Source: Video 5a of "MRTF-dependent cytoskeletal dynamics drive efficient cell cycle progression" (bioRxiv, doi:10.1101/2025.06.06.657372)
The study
The authors inactivate the SRF cofactors MRTF-A and MRTF-B in mouse fibroblasts and epithelial cells and examine proliferation, the actin cytoskeleton, cell shape and motility.

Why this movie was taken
It belongs to a set testing re-expression of MRTF-A. The cells are SV40-immortalised mouse embryonic fibroblasts, Mrtfa-/-;Mrtfb fl/fl, carrying a doxycycline-inducible MRTF-A-HA with IRES-linked GFP. 4OHT was used to delete Mrtfb; at day 12, doxycycline was added 1 h before imaging. Companion movies show untreated and 4OHT-only cells. This file is the GFP channel alone, in greyscale, single panel; brighter means more GFP, the marker for the inducible cassette. Video 5b is the matching phase-contrast view. Phasefocus Livecyte, 10x objective, 2 images/h. The printed clock runs from 000 to 4309 over 140 frames (31 per frame, so apparently minutes, about 72 h); the video legend says 40 h, another legend three days. No scale bar is visible in the frames shown.

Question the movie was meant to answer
After doxycycline, does GFP signal change, when and in which cells, and what are the shape, movement and division of any visible cells?

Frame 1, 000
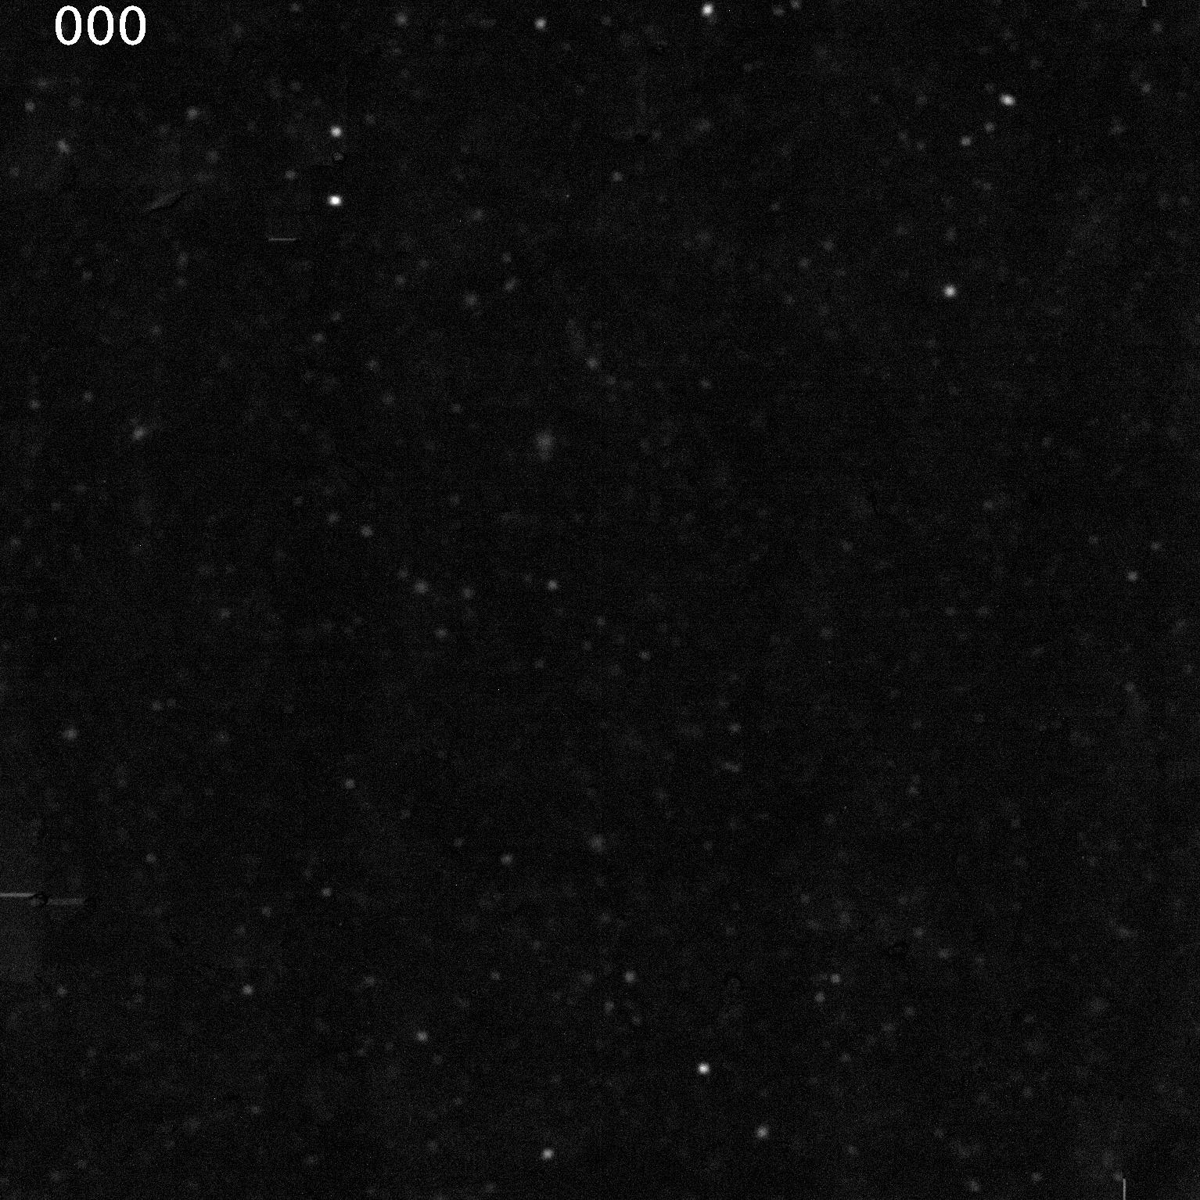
These immortalised fibroblasts should by now lack both MRTFs: MRTF-A was absent from the start, and 4OHT was given to delete Mrtfb 12 days ago. MRTFs normally link the actin cytoskeleton to transcription. Monomeric G-actin binds their RPEL motifs and restrains them; when actin assembles into filaments, freed MRTF accumulates in the nucleus and, with SRF, activates cytoskeletal genes (PMC4963197), including those for actin, its regulators, and contractile and adhesion proteins. Losing both cofactors should therefore weaken the machinery that cells use to spread, pull and move.

Doxycycline, added an hour ago, should switch on one transcript encoding MRTF-A-HA and, through the IRES, GFP. GFP thus reports which cells express the cassette, not whether MRTF-A is nuclear or active.

At clock 000 the population is GFP-negative. The matching phase-contrast view shows about 25 attached cells, mostly compact and rounded in outline, and none has GFP above its surroundings. This fits the short induction, since GFP must still be transcribed, translated and folded into its fluorescent form. The scattered faint and bright specks are not cells: many recur at the same places in the untreated and 4OHT-only movies, so they belong to the imaging system and say nothing about leaky expression.

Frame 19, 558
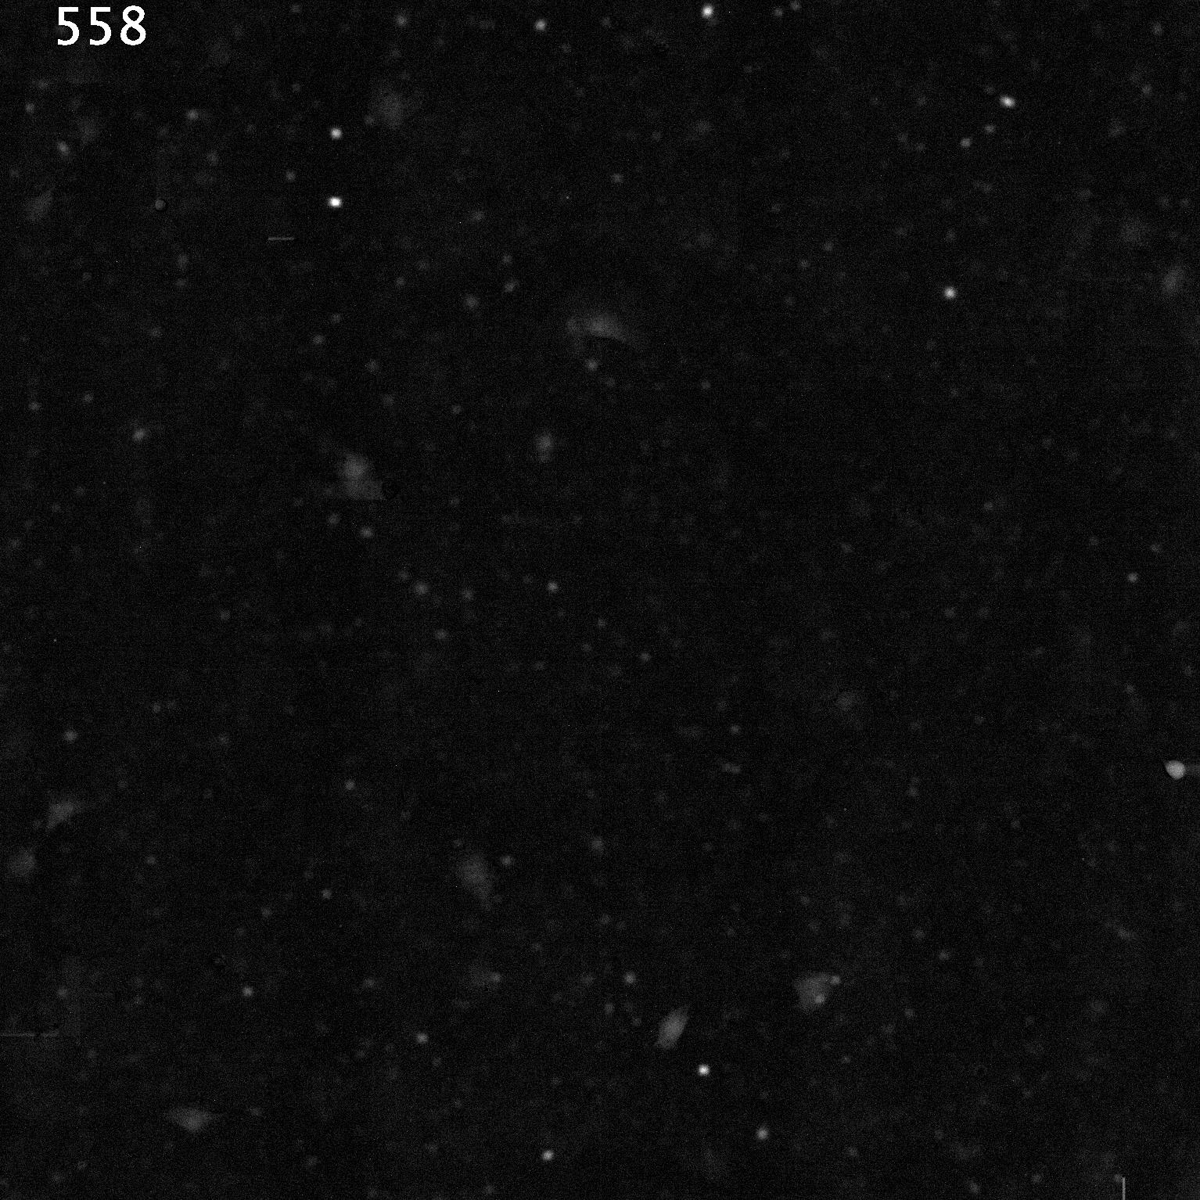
Most of the fibroblasts have now switched on the inducible cassette, though many only weakly. The first faint GFP appears in a few cells around clock 217 to 279. When matched to the phase-contrast view, about 14 of 24 attached cells are above background at 372 and 18 of 25 at 558; only a dozen or so are bright enough to pick out by eye. If the clock is in minutes, the first signal took roughly 4 to 5 h of imaging to appear, which fits the time needed to transcribe, translate and mature GFP and for it to build up. MRTF-A-HA, made from the same transcript, is probably accumulating too. The uneven response may reflect differences in cassette or transactivator expression.

The GFP-positive cells are attached but mostly compact: several broad or angular, one crescent-shaped, one more spindle-like. They barely travel, about half a cell diameter or less net in 310 clock units, much like the cells of the 4OHT-only movie over the same period. Expression has therefore begun before motility has visibly recovered, as expected if MRTF-A must first rebuild its target proteins. A brighter compact body at the right edge is a rounded cell, either dividing or dying.

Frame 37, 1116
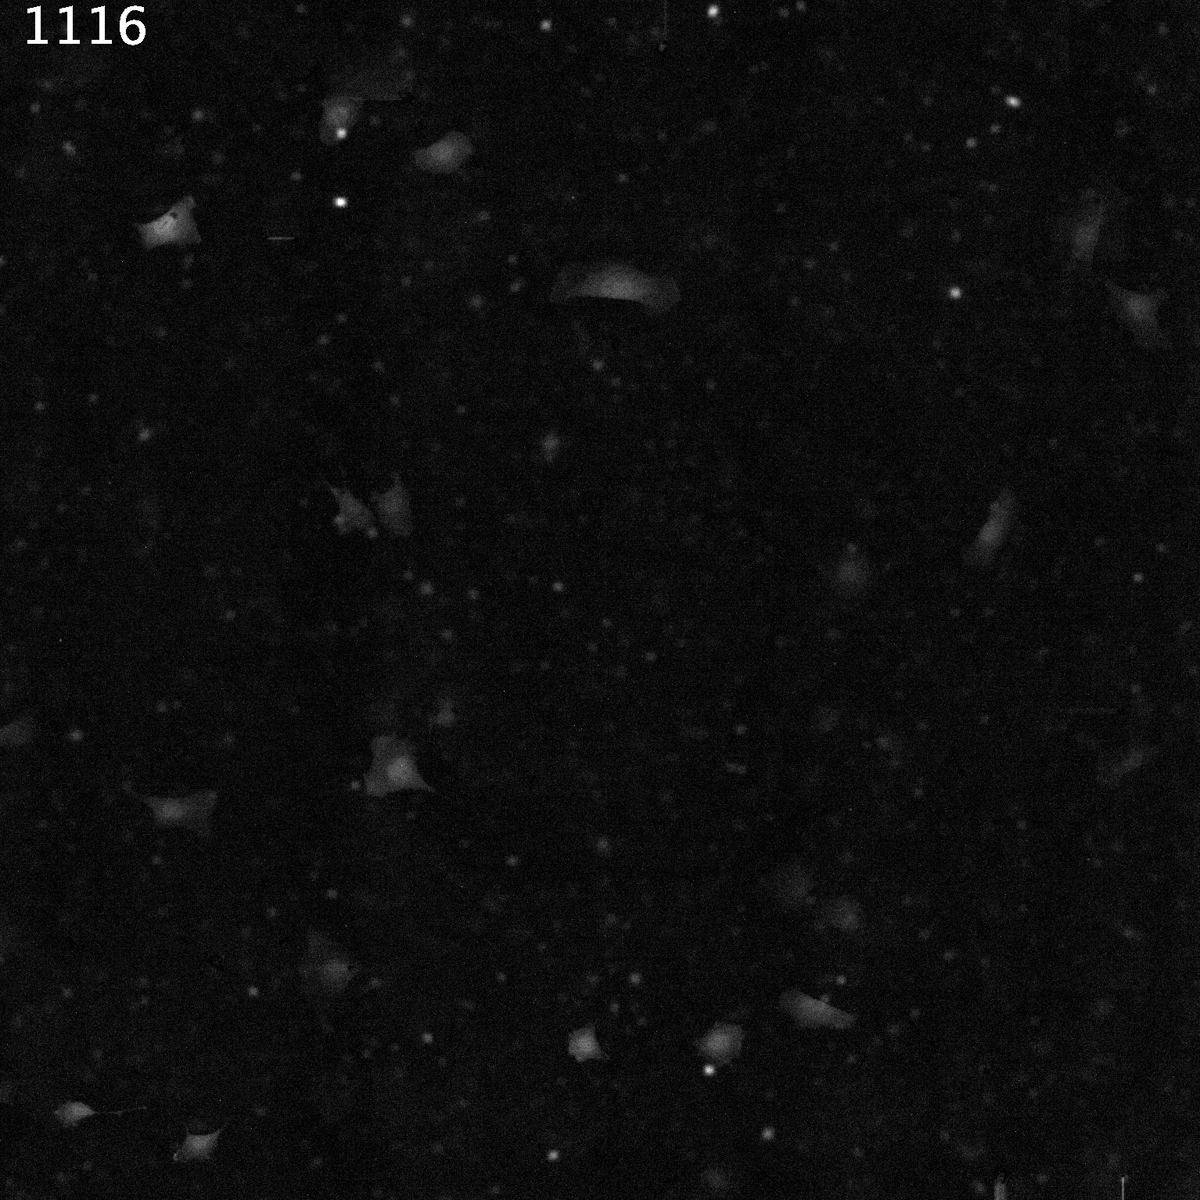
The fibroblasts are still accumulating cassette product, and almost all of them now express it. About 30 of 32 attached cells in the matching phase view are GFP-positive, against 18 of 25 at clock 558, and typical signal per spread cell roughly doubles before levelling off near 1000. One upper-right cell is a clear exception: it has no detectable GFP and stays compact and almost stationary.

GFP-positive cells are also dividing. The rounded cell at the right edge splits at 589 and its daughters re-spread by 620, so it was in mitosis. A second is round at 589, two-lobed at 620 and two cells by 682; a third is round at 713, a pair at 744 and re-spreading by 775. A cell left of centre is a bright doublet at 961 and two spreading daughters joined by a thin strand at 992 to 1023, probably a late cytokinetic bridge. Rounding gathers GFP into a thicker cell, so the brief brightness is not a burst of expression.

Cells begin to travel late in this interval: one tapered cell advances by more than its own length, and the crescent cell widens and moves with its convex edge leading, as fibroblasts driven by a broad lamellipodium do. Motility thus follows GFP by several hours, which fits growing MRTF-A rebuilding actin and adhesions.

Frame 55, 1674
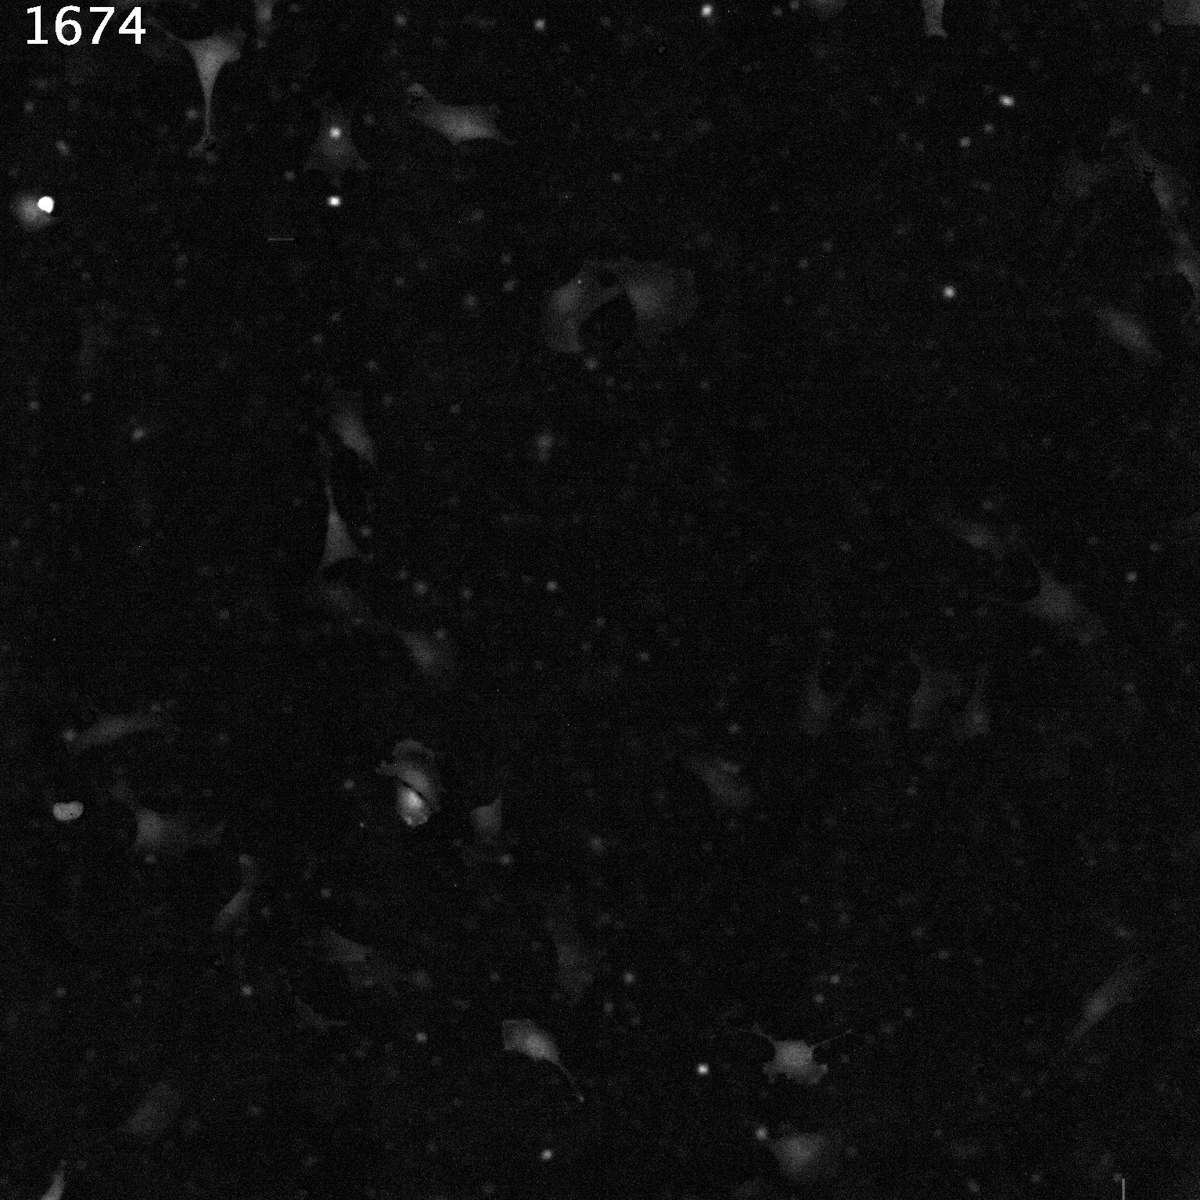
The GFP-positive fibroblasts are changing state: they spread, elongate and move. Across the cells seen in the matching phase view, frame-to-frame displacement is now roughly four times that at the start and outlines have become clearly less round, whereas cells in the 4OHT-only movie speed up far less and stay compact. The one GFP-negative cell at upper right divides near clock 1550, but it and its daughters remain small and nearly stationary among moving neighbours. This favours MRTF-A restoring protrusion and adhesion cell by cell, although one lineage is a small sample.

About 38 of 43 attached cells are labelled. The crescent cell is still spread at 1209, compact by 1240, two bright lobes by 1302, and gives two broad daughters that stay neighbours. They are dimmer than the mother, as expected when division shares out GFP and spreading thins the cell. The large ruffled cell further down rounds by 1612 and is two apposed bodies with a dark cleft by 1674, probably a fresh division. A compact body at the left edge is also two-lobed at 1643.

The angular cell at upper left has moved up by more than two of its earlier lengths, trailing a long, thin tail: its front advances while rear adhesions probably release slowly. Individual cells are no longer becoming brighter, so synthesis may roughly balance dilution and turnover.

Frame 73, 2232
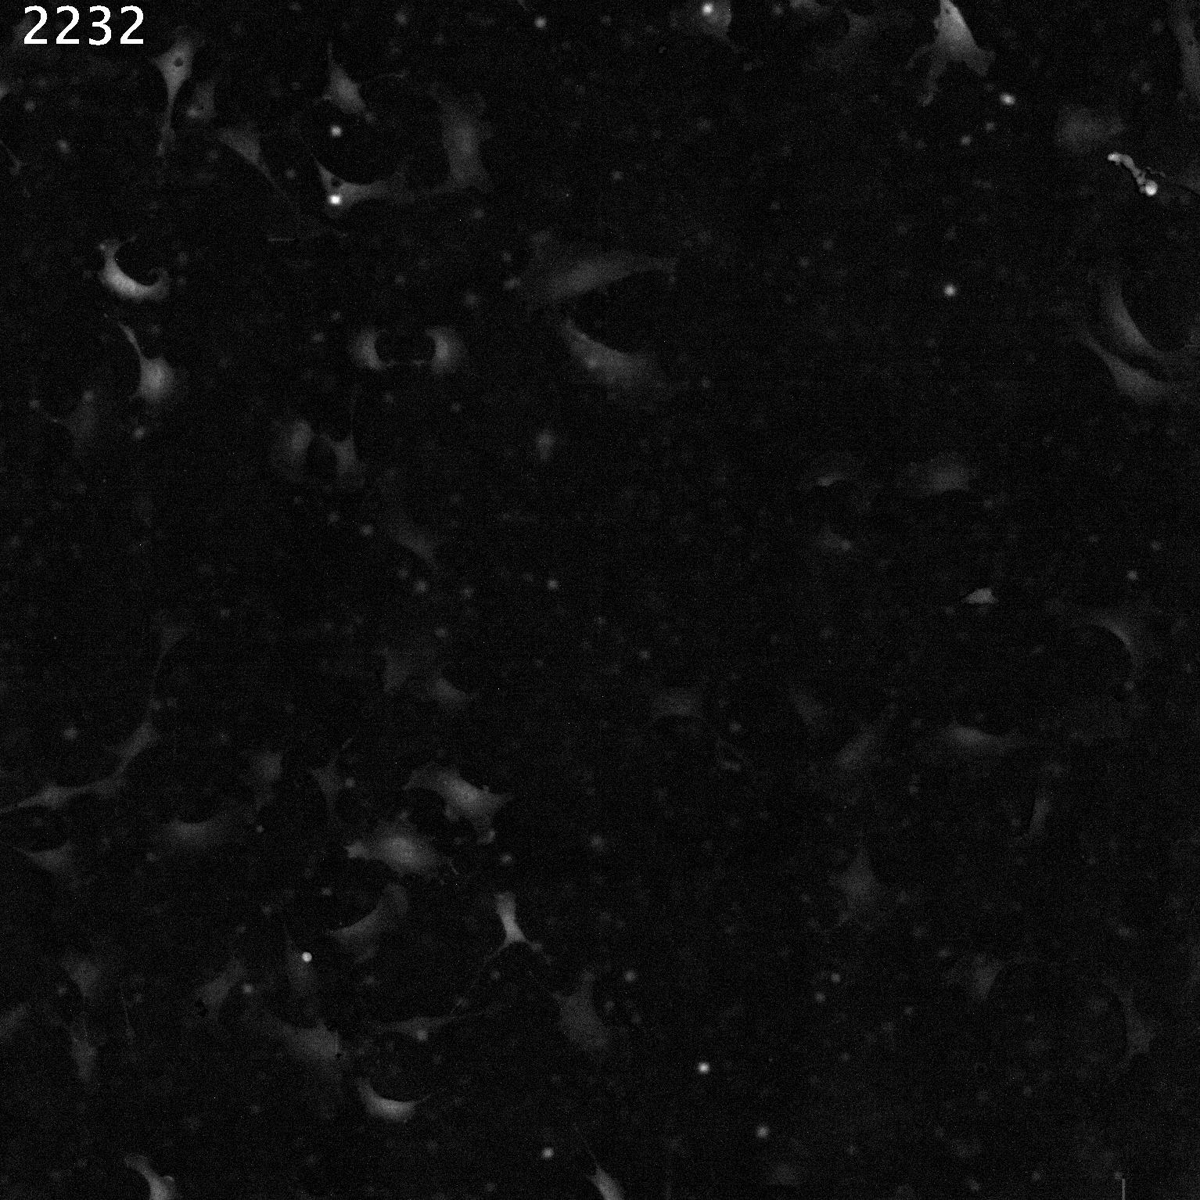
The GFP-positive fibroblasts keep proliferating, completing division and re-spreading within a few frames. A bright round cell in the upper left at clock 2139 is, by 2232, two daughters facing each other across a thin bridge, probably the midbody stage before abscission. Just below it, a compact two-lobed body opens into two flattening daughters. The pair with the dark cleft has separated into two spread cells by 1767, confirming that division. The two-lobed body near the left edge gives way to dim, spread cells, so mitosis is likelier there than death. Near the upper right edge one cell is two-lobed at 2201 and flattened by 2232, while its round neighbour becomes a beaded row in the same step, probably blebbing as it divides.

Roughly sixty labelled cells are now present, though individuals are no brighter: division is adding cells while diluting their GFP. The crescent cell's daughters have become two arcs, still neighbours but pulling apart, and other cells elongate and draw out long tails, so protrusion, adhesion and rear retraction are working. By contrast, the two GFP-negative daughters at upper right, seen only in phase contrast, remain compact and have hardly moved. That in-field difference supports an effect of MRTF-A expression, within the limits of a single lineage.

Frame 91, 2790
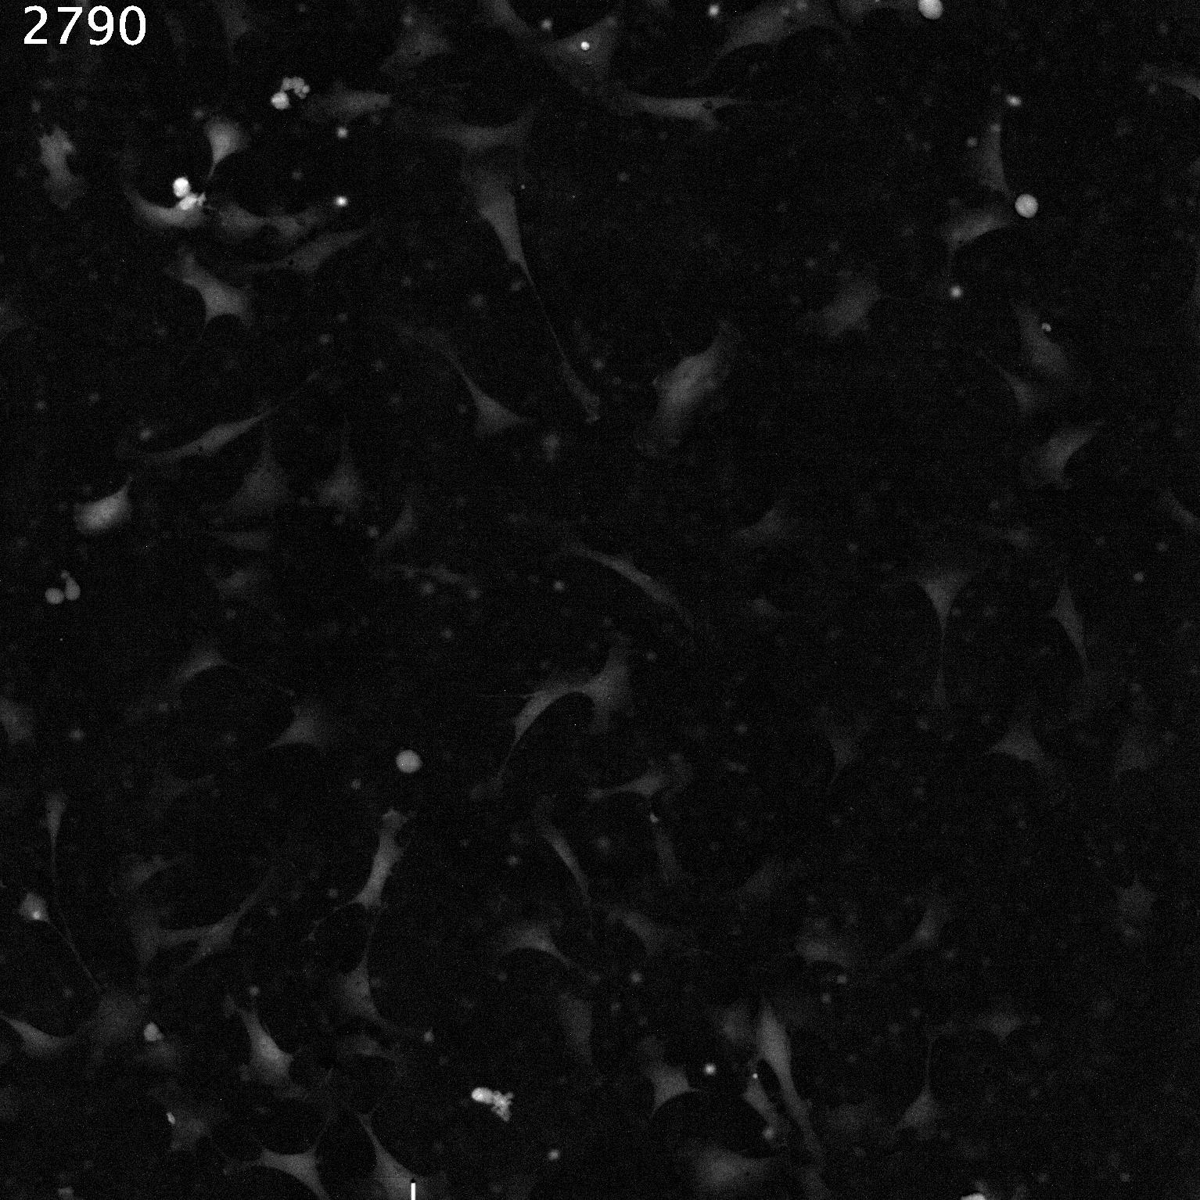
The labelled fibroblasts are still growing in number, to roughly a hundred, and almost all cells in the matching phase view carry GFP. Division explains the bright bodies seen so far. The pair joined by a midbody has parted and re-spread by clock 2325, as has the pair below it. Near the upper right edge the beaded body has given way to spread cells by 2263. Two neighbouring arc-shaped cells just below then round up together at 2294, are lobed clusters by 2325 and four separate spread cells by 2418. A two-lobed body near the centre at 2604 is two flattened daughters by 2666 to 2697.

Two round cells at upper left at 2697 are both irregular and blebbing by 2728, and one has left a flattening pair by 2790. A round body again occupies the other site at 2759 and is ragged by 2790, as is a second, newly rounded cell above it. Because other cells bleb like this and then spread, mitotic exit is likelier than apoptosis. Blebs probably reflect strong cortical contraction acting before daughters re-adhere.

The two broad arcs in the upper middle separate; one probably becomes the cell trailing a tail over two body lengths, so its front outpaces rear release. Spread cells are no brighter.

